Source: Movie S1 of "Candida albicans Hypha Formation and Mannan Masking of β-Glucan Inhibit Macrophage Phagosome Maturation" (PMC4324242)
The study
The authors use live-cell imaging of mouse macrophages that take up the fungus C. albicans, and test whether fungal viability, morphology and cell wall composition affect phagosome maturation.

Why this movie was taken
It is the live-fungus condition, to be compared with a matching movie of heat-killed fungus. Thioglycolate-elicited mouse peritoneal macrophages are mixed with live C. albicans CAI4 (strain NGY152, used as wild type), in a standard assay with about 3 yeast per macrophage at 37°C. Red is LysoTracker Red, a weak-base dye retained in acidic compartments. Green outlines the fungal cells; it is probably FITC applied before mixing, though the caption does not say so. Panels: top left, transmitted light (DIC); top middle, red; top right, green; bottom left, merge; the remaining grey area is empty. Images were taken every 1 min over a 90-min period. No clock or readable scale is visible in the frames supplied.

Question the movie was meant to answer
After a macrophage engulfs a live fungal cell, does LysoTracker signal appear at the phagosome, and if so when and where relative to the fungal cell?

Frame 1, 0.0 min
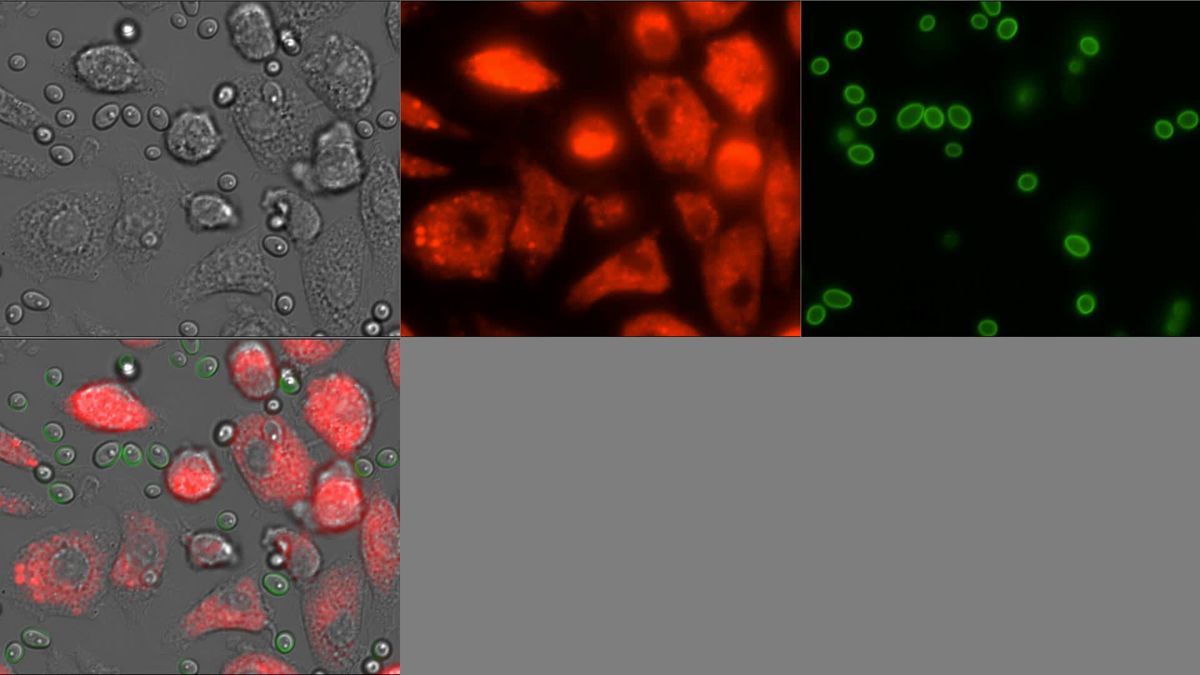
Thioglycolate-elicited macrophages are meeting live *C. albicans*, and the frame catches them with most of the fungus still outside. In general, a macrophage recognises wall mannans and β-glucans, wraps the particle in actin-driven membrane and seals it into a phagosome. That compartment then matures by acquiring proton pumps and fusing with late endosomes and lysosomes. *C. albicans* can oppose this, notably by switching from yeast to hypha, so the experiment asks whether a phagosome holding live fungus becomes acidic.

LysoTracker already fills the macrophages' existing acidic compartments: it is granular in the cytoplasm, leaves the nucleus dark, and forms several large bright vesicles at the edge of one spread cell. Rounded cells look brighter, probably partly because they are thicker, so whole-cell intensity is a poor measure of acidity. The useful readout will be local signal around a fungal cell.

The fungi are ovoid yeast with no evident hyphae, and their walls carry the green label. Most lie between macrophages, some touching them. One yeast-shaped body overlies a spread macrophage near its upper edge; its faint, defocused wall signal leaves open whether it is inside or on top. No distinct LysoTracker ring surrounds any yeast, giving a baseline before clear phagosome acidification.

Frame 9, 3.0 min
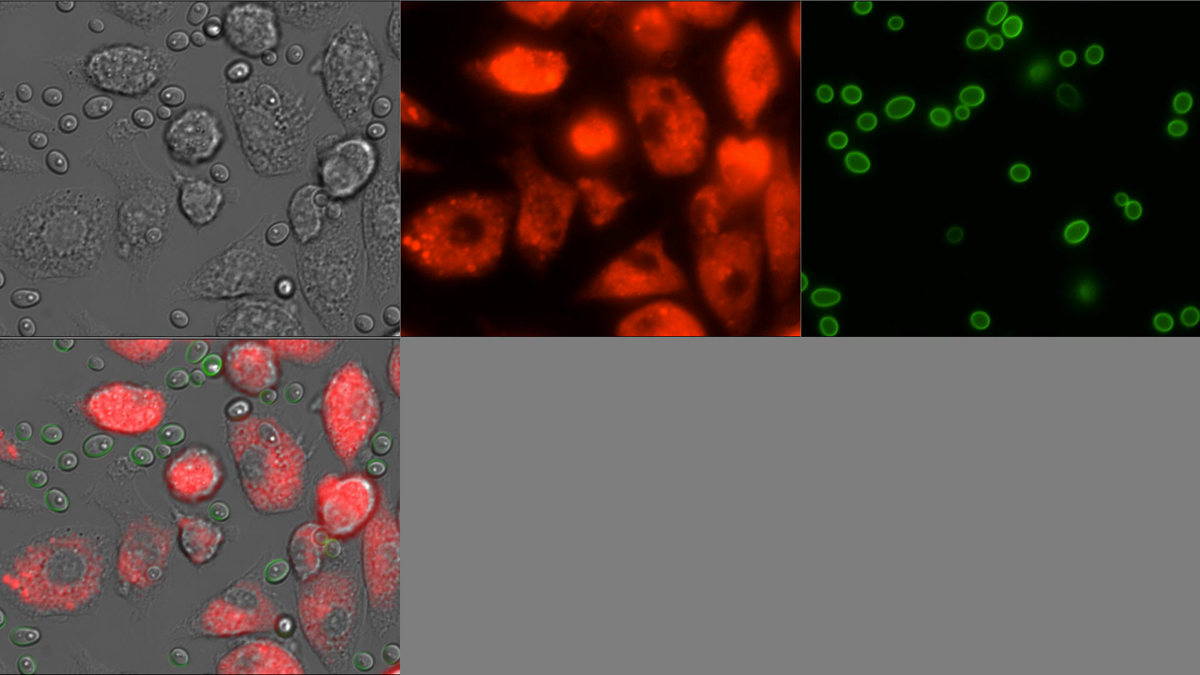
One spread macrophage now appears to be holding a yeast in a compartment that has not acidified. The body noted earlier near its upper edge develops into a dark oval gap in the LysoTracker-filled cytoplasm by about 1 min and persists, while its wall sharpens into a faint ring. The yeast is probably displacing cytoplasm inside a phagosome or deep phagocytic cup, though sealing cannot be seen and a focus change may contribute. No LysoTracker ring borders it, as expected before enough proton pumping or lysosome fusion.

A similarly dim yeast sits within the macrophage second from the left; it was already there at the start and my first note missed it. If the label is FITC, acid quenching could dim such walls, but focus or weak labelling could too.

Elsewhere, a yeast pair, perhaps mother and bud, settles against a small macrophage as that cell changes shape, while most fungi remain outside and yeast-shaped.

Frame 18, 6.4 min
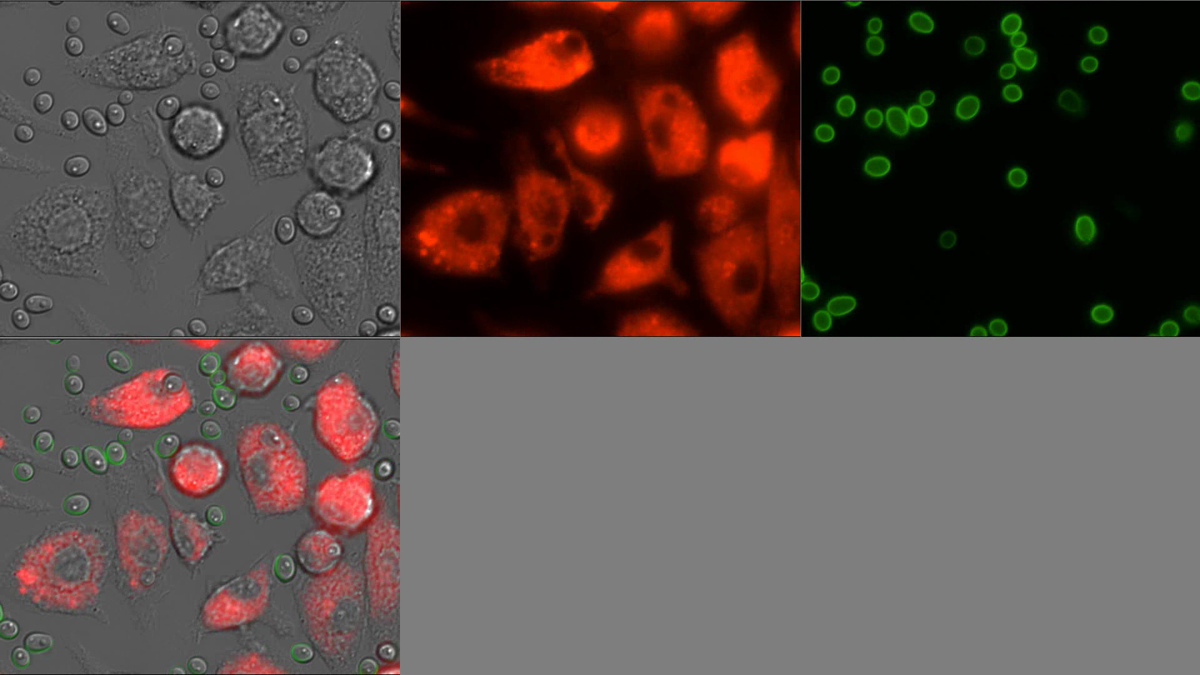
Uptake is spreading to more macrophages, and one new phagosome has probably begun to acidify. The small macrophage that met the yeast pair has rounded up, and between 3.8 and 5.7 min the two walls lose roughly nine-tenths of their total signal while a yeast outline stays sharp within the cell. A focal shift would blur such a signal more than remove it, so acid quenching soon after closure fits better, if the label is FITC. No stable LysoTracker ring has formed there yet.

The elongated macrophage at the upper left has spread, and by 6.4 min a dim-walled yeast lies over a LysoTracker-poor gap near its broad end, probably newly internalised. The earlier yeast in the spread macrophage still sits in a dark gap. In the macrophage second from left, bright puncta border the yeast-associated gap, perhaps acidic vesicles docking, but they form no continuous ring.

A neighbouring small macrophage extends a LysoTracker-containing process toward a nearby yeast, possibly exploratory. No hyphae are evident.

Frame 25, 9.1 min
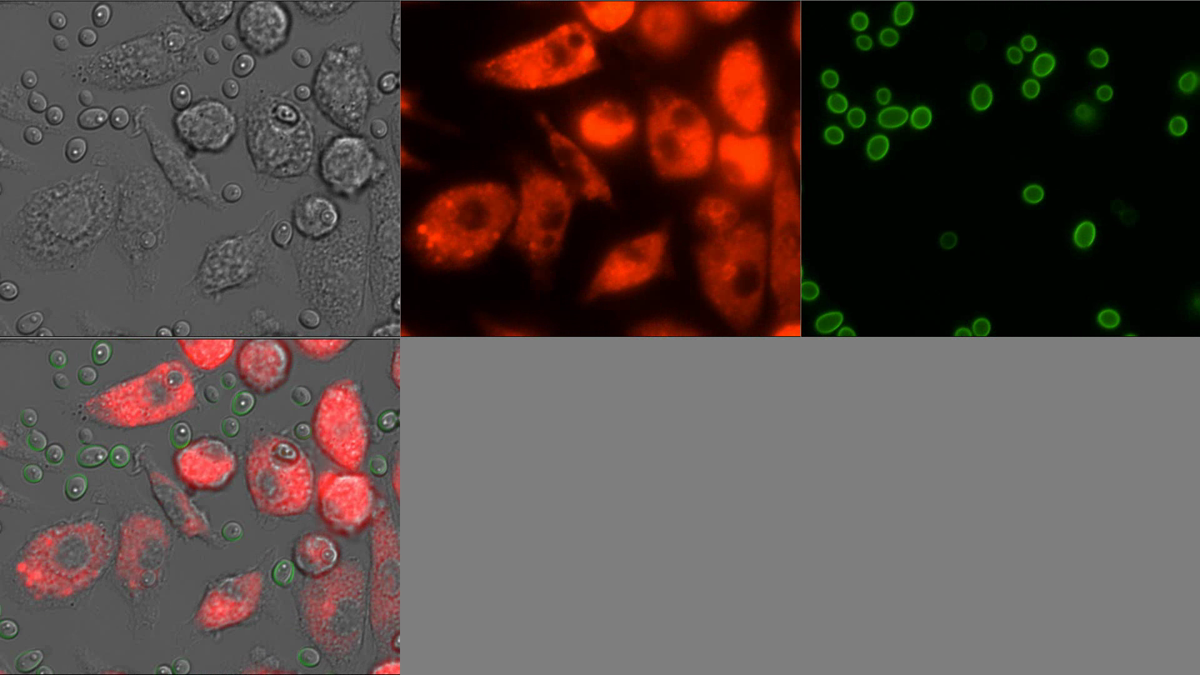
The macrophages keep internalising yeast, and vesicles rich in LysoTracker now border some of the phagosomes. In the small rounded macrophage, LysoTracker separates several dark gaps at 7.6 min, then loops around one by 9.1 min, close to the two walls, which remain faint. Vesicle fusion with an acidifying phagosome could produce this, although cytoplasm squeezed between fungi would look similar.

In the upper-left elongated macrophage, the dim fungal wall fades almost completely between 6.4 and about 8.3 min while the yeast outline stays within the cell. If the label is FITC, this is probably acid quenching after recent uptake. Its compartment nevertheless remains a LysoTracker-poor gap, so a dark gap need not be a neutral one: the yeast itself fills most of the space and may leave little fluid for the dye.

The central spread macrophage's yeast becomes strongly refractile by 8.3 min and its wall signal blurs, probably because it tilted or changed height. Its gap is rounder and still unringed. In the macrophage second from left, a bright punctum persists beside the yeast gap, consistent with docking but not proof of fusion.

The neighbouring small macrophage elongates without capturing its nearby yeast.

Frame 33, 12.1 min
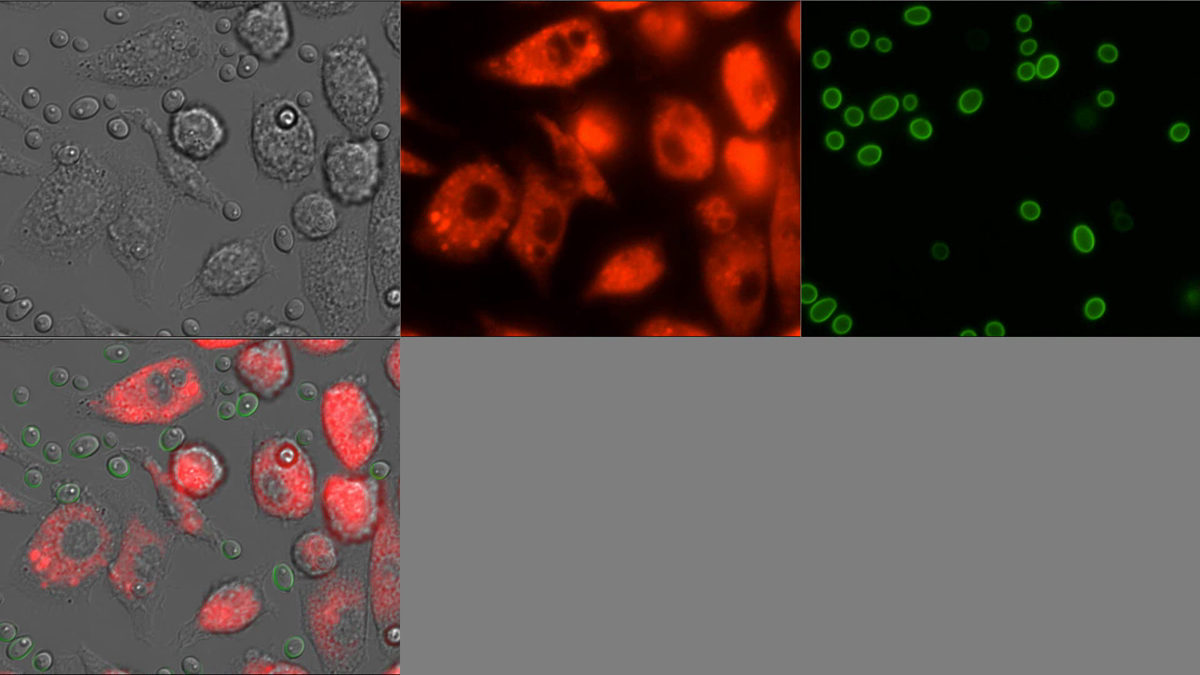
The phagosomes are gathering LysoTracker-rich material at their borders, most convincingly in the small rounded macrophage. There, the loops around the gaps persist through the interval and lie near the two dim walls, so the earlier loop was not a one-frame flicker. Docked or fused acidic vesicles could produce this, though cytoplasm squeezed between yeasts still could too. In the macrophage second from left, the yeast gap gains a clearer rim with adjoining puncta, while the upper-left cell's gap stays mostly unringed.

The central spread macrophage complicates the reading: its yeast gap fills with LysoTracker signal by 12.1 min as the yeast turns intensely refractile and its wall blurs. The yeast probably rose above the focal plane, leaving cytoplasm beneath, so this is not evidence of acidification, and a yeast on top of the cell remains possible.

The leftmost macrophage shifts toward a yeast and touches it, and the small elongated macrophage's tip reaches its neighbour; both yeasts keep bright walls. No hyphae are evident.

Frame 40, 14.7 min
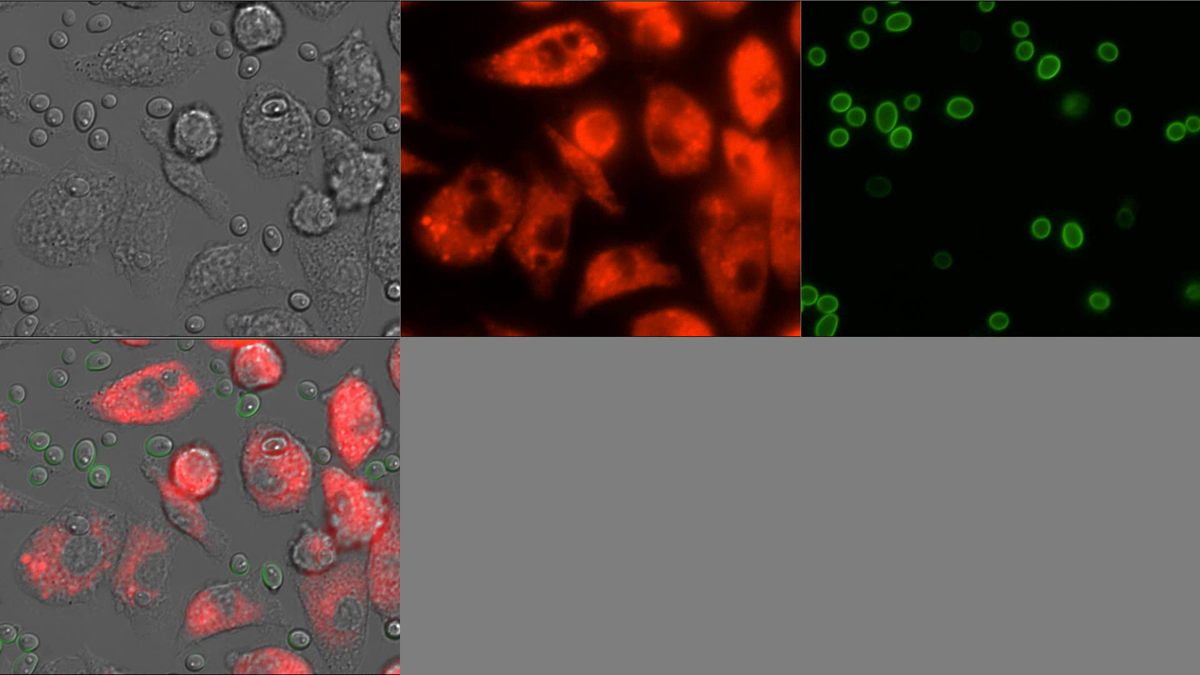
The leftmost macrophage has probably engulfed the yeast it touched at 12.1 min. From 12.9 to 14.7 min the yeast moves inward from the cell edge, its wall loses most of its signal, and an oval LysoTracker-poor gap opens around it. The yeast outline stays sharp throughout, so loss of focus is unlikely; if the label is FITC, the new phagosome is acidifying within about two minutes of the gap opening. By 14.7 min small acidic puncta lie near the gap, but no ring encloses it.

In the small rounded macrophage, the LysoTracker loops blur from 13.6 min and are barely resolved by 14.7 as that cell becomes rougher and more refractile, so it may simply have left focus. In the second macrophage from the left, puncta remain at the yeast gap.

A bright LysoTracker patch lies over the central yeast at 12.9 min but is not held at 13.6–14.7, so it could be a vesicle passing through focus. That yeast tips from a round to an oval profile, supporting reorientation, though it may still lie on top. The lower macrophage flattens and extends a broad protrusion, while a large rounded one pushes lobes toward the small rounded cell. No hyphae are evident.

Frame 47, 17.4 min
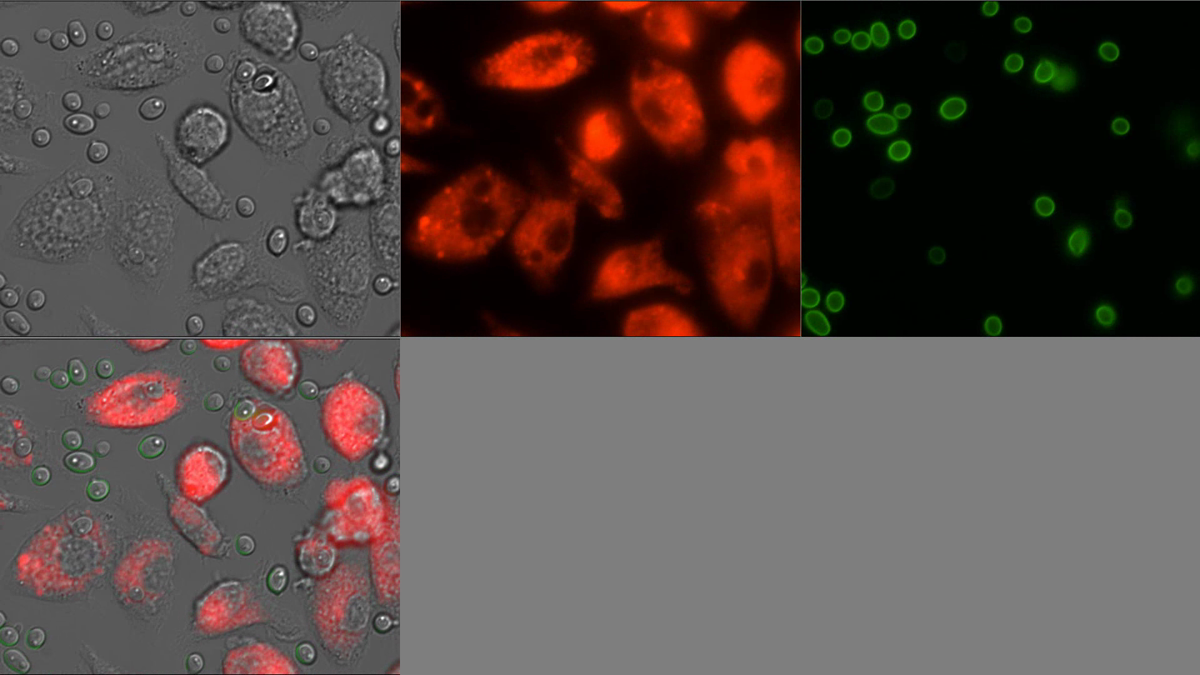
A macrophage coming into view at the upper-left field edge captures a yeast, and the steps are unusually clear. The cell reaches the yeast at about 15.5 min; by 16.6 a LysoTracker-poor gap, edged by a thin loop and flanked by large acidic puncta, surrounds a wall that is still bright; by 17.4 that wall has lost most of its signal while its outline remains sharp. The order fits a cup or new phagosome parting the cytoplasm first, with acid quenching of the wall within about a minute, if the label is FITC. The loop preceded the dimming, so it is probably at least partly a sleeve of cytoplasm. The macrophage second from the left keeps its rimmed yeast gap, while the leftmost cell's newer gap remains unringed around a faint wall.

The central macrophage narrows into a leading tip and reaches an outside yeast by 17.4 min, perhaps starting another capture. A compact LysoTracker spot overlies its original yeast at 16.6–17.0, then gives way to a faint oval outline by 17.4.

In the small rounded macrophage, one faint wall brightens abruptly at 17.4, roughly twofold. A brief loss of acidity could cause this, although the cell is also changing shape. Outside, a yeast in the lower-left cluster has a small pointed bump, an early bud or germ tube.

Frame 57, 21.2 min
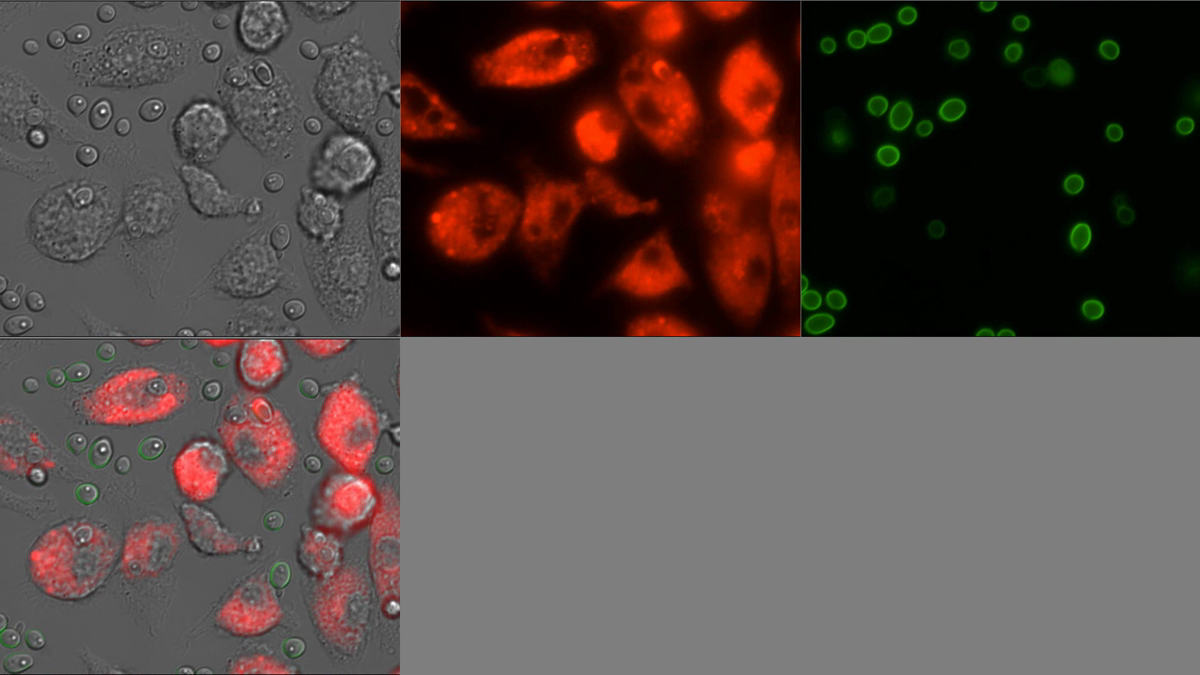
The central spread macrophage now gives the movie's best evidence for a phagosome collecting LysoTracker. From about 19.3 min a bright cap sits at one pole of its original yeast, and by 20–21 a thinner oval rim follows the rest of that yeast's outline. The cap reaches about 1.8 times the surrounding cytoplasm. Fusion with acidic vesicles and proton pumping would explain this; a one-sided cap suggests a pocket of acidic fluid or clustered lysosomes where the membrane stands off the wall. This macrophage has probably also engulfed the second yeast it touched, whose wall loses about four-fifths of its signal by 21.2 while its outline lies inside the cell edge in an unringed gap.

In the upper-left elongated macrophage, the nearly invisible wall regains most of its brightness in a single step at 20.0 min and holds it to 21.2. Its outline in transmitted light hardly changes, so a sudden rise in pH fits better than a focal shift, if the label is FITC.

The field-edge macrophage keeps its looped gaps. The leftmost cell rounds up without a clear ring. The small elongated macrophage extends a process, but its target yeast shifts away, still bright-walled. In the lower-left cluster outside the cells, one yeast's bump has lengthened into a short germ tube lacking wall label.

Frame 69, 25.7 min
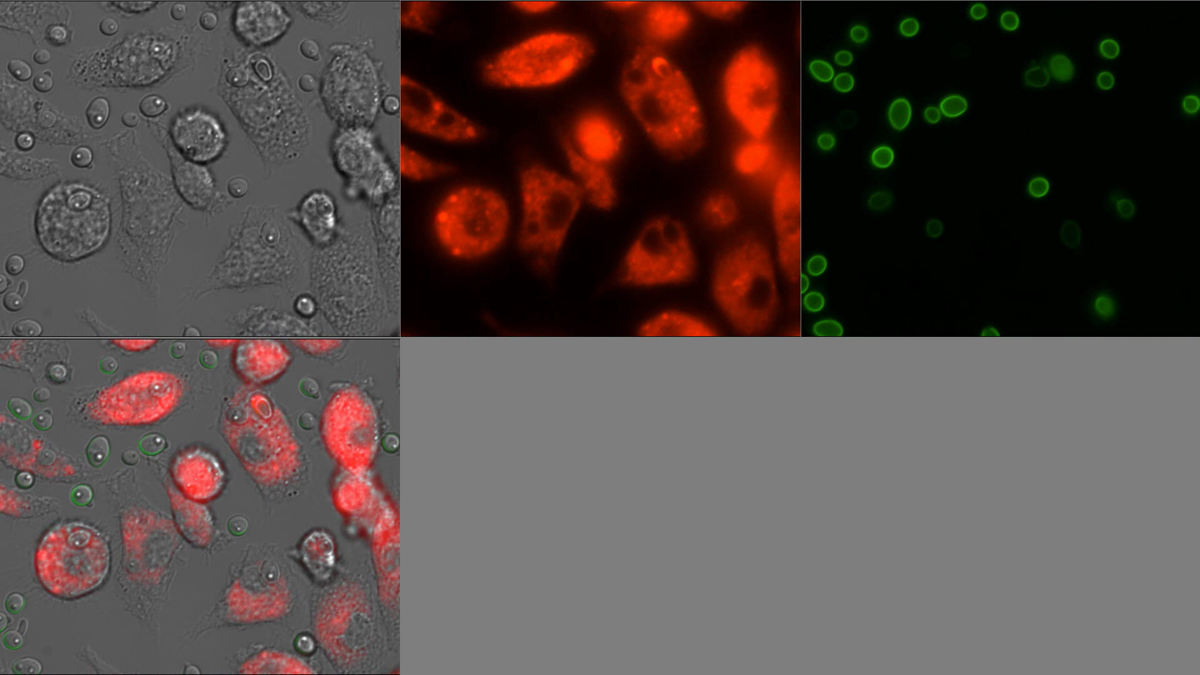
The lower macrophage has probably engulfed the elongated yeast touching its upper edge, giving a usable order of events. By 22.7 min a second LysoTracker-poor gap opens beside its nucleus while the wall is still bright. The wall then loses nearly nine-tenths of its signal by 24.6, and by 25.7 a faint oval remains within the cell. Cytoplasm therefore parts around the yeast before its wall dims, fitting cup formation, then closure and acid quenching, if the label is FITC. Thin LysoTracker borders divide the gaps, but no distinct ring has formed.

The central macrophage's LysoTracker cap and rim around its original yeast persist, strengthening the case for a mature phagosome. In contrast, the second macrophage from the left spreads but keeps its small gap unfilled, and the rounded leftmost cell still lacks a clear ring. LysoTracker thus gathers unevenly, although uptake times differ.

The upper-left yeast's wall disappears at 22.7, returns at 23.8 and is gone again by 24.6, with its outline visible throughout. Such fast, all-or-none switching suggests a phagosome that briefly loses and regains acidity.

The small elongated macrophage withdraws its process and settles against its rounded neighbour. The germ tube in the lower-left cluster is now almost one yeast diameter long.

